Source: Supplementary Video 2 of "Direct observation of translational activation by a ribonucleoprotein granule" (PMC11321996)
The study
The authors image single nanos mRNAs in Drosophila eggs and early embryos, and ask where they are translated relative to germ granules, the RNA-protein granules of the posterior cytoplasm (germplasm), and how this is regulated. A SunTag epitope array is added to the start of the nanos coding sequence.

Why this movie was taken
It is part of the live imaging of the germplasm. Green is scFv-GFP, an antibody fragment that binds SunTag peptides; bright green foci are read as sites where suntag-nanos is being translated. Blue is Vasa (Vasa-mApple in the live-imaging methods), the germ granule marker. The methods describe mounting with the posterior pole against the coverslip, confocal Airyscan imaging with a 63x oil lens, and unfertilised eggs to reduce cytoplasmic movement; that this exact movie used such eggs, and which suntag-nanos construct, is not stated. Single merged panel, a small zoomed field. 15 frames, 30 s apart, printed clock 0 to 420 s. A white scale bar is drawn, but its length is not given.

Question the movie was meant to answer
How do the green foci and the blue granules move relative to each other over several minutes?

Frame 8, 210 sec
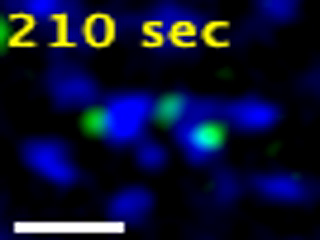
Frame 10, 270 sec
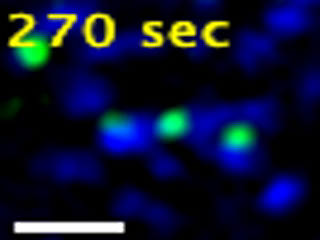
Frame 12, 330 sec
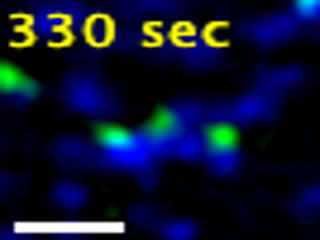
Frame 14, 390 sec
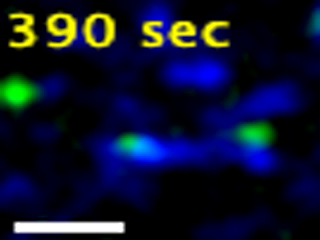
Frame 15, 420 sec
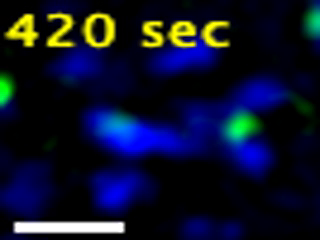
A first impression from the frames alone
Central polysome changes neighbours: it leaves the outer polysome, nears the first granule, then is lost. Seen: the central focus starts closer to the outer focus than to the first one. From about 270 s it is closer to the first, lies on Vasa that runs into the first granule at 300-360 s, and leaves only a faint speck at 390 s. By eye, the distance between the first and outer foci changes proportionally much less than the distance from first to central, so the central one shifts within the group. Inference: this could be handover of a translating mRNA between granules, transport on a small Vasa body that docks with the first granule, or projection of objects at different depths. It is the best candidate here for exchange between granules, whereas the summary stresses lasting association.

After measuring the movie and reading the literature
Middle translation spot shifts neighbours; handover unproven
In one close-up of a fly egg, the middle of three spots where nanos mRNA is being translated becomes nearer its left neighbour and then fades from view; neighbour changes are common in a second movie but such close approaches are not, and nothing shows the mRNA changing granule.

The tests that would decide this, mRNA position and depth, cannot be run: the movie has neither an mRNA label nor z data. What follows concerns one event in one cluster.

Three foci, each read as a translating suntag-nanos mRNA, share a close-up of germplasm. The first reader saw the middle one leave the right-hand (outer) focus, approach the left-hand (first) one and vanish.

The geometry is partly right. The middle focus is nearer the outer one in 9 of 9 frames to 240 s and nearer the first in 4 of 4 from 270 s. Between 210 and 360 s first-to-central distance falls from 0.70 to 0.33 µm, while first-to-outer falls by a fifth. Central-to-outer widens only modestly, from a mean of 0.42 to 0.55 µm. The focus fades over 90 s and leaves a background-level speck. Against the track's own wandering the shift is weak (p = 0.08, window chosen by eye).

A change of Vasa partner is not seen. Compared with random Vasa-edge points at equal separation, neither connection switches. The first-to-central connection is above the random median in 13 of 13 frames, but equally before the approach, so it may reflect long-standing closeness or the crowded mesh.

Video 3 gives a mixed comparison. Neighbour crossovers are common: 17 of 32 triplets, 35 of 120 overlapping windows. But an approach as large as this one occurs in 0 of 46 windows, from 6 pairs starting 0.5-1.0 µm apart, and in 1 of 99 up to 1.5 µm. So changing neighbours is ordinary in that field; coming this close is not. Video 3 lacks Vasa and is a depth projection, so it cannot test exchange.

The likeliest account remains jostling seen in two dimensions, then focus loss (68%, inferred). Support for depth movement is thin: 2 of 40 brightness steps exceed two-fold. Transient docking is the main alternative (15%); stopping translation or a tracking swap could explain the loss. Handover (5%) has no direct evidence.

The question is already in print. A reviewer asked whether a site in another panel hops between granules; the authors made this movie in reply, noted changing relative spot positions, and concluded that spots stayed with their granules. Fig. 3b tracks only the first and outer foci. Extended Data Figs 4 and 6 add no live pairwise positions. What remains is that the central focus was not plotted. Three-dimensional imaging every few seconds of the suntag-nanos-MS2 flies the authors report having, with Vasa, would test it: handover predicts mRNA leaving one Vasa body for another at matched depth.

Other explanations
1. C on its own Vasa body docks transiently with the first granule. About 15%. FOR: Vasa under both foci at 300-360 s; F-C connection above the random median in 13 of 13 frames; an approach of this size is absent in 46 comparable Video 3 windows. AGAINST: percentile does not rise as they close (mean 78 in frames 1-9, 77 in frames 10-13). Needs 3D Vasa or photoconversion; cannot be run here.

2. Identity error. About 7%. F and C are 0.33 µm apart and partly fused at 360 s; between 360 and 390 s F and O move in opposite directions (-18 and +14 px in x) while the Vasa field shifts about 2 px. Were C the left survivor it would have moved about 0.52 µm.

3. Handover of a translating mRNA between granules. About 5%. FOR: crossover at 270 s in 1 cluster, with C-O widening 0.13 µm. AGAINST: no Vasa-partner switch; no mRNA label. The authors cite FRAP with over 70% of nanos mRNA immobile and assume movement between granules rare.

4. C stops translating, or merges with F. About 5%. FOR: C's signal falls 54% over 270-360 s, too gradual to exclude run-off. AGAINST merging: F at 390 s is 41k, less than F + C (56k) at 360 s. Stopping and focus loss cannot be separated.

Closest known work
Nearest: PMC11321996 (opened; source paper and its peer review). Same: this movie; changing relative spot positions acknowledged; hopping between granules raised by a reviewer. Left as new: measurements of the untracked central focus only.

PMC10128949 (opened in part): Drosophila germ granules dock 1-3 min and then mix at nc14 in pole cells, shown with photoconverted Osk-Dendra2; fusion not observed at earlier stages. Differs: stage, and no translation reporter.

PMC4918342 (opened in part): germ granule structure and homotypic clusters; passages found gave no test of movement between granules.

PMC10526803 (opened in part): mRNAs localise at granule boundaries in human cells.

PMC6375083 (Moon 2019; not available): known only from reviewer 3's summary of translating mRNA contacting granules.

Lerit and Gavis 2011, Trcek 2020: not found by search; known only through the authors' reply.

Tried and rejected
- Track regression (p = 0.0001): not accepted, frames autocorrelated; step resampling p = 0.08.
- Raw Vasa bottleneck switch: not accepted after matching for separation and frame. The measure does separate visible cases: 221 for the C-O join at 30 s, 22 for the F-C gap at 0 s.
- My earlier statement that C never measurably leaves O: withdrawn; C-O widens by 0.13 µm on average.
- My earlier statement that the shift is no larger than ordinary jostling: narrowed. It holds for displacement and neighbour change, not for the fall in distance.
- Video 3, any distance change >=0.37 µm: 18% of 110 windows; these are nearly all increases.
- Brightness swings as proof of depth movement: weakened, 2 of 40 steps.
- Drift: up to about 30 px per frame in the Vasa field; pair distances are unaffected by uniform drift.
- Not run: 3D position, mRNA identity, channel delay and registration, formal duplicate-frame test.

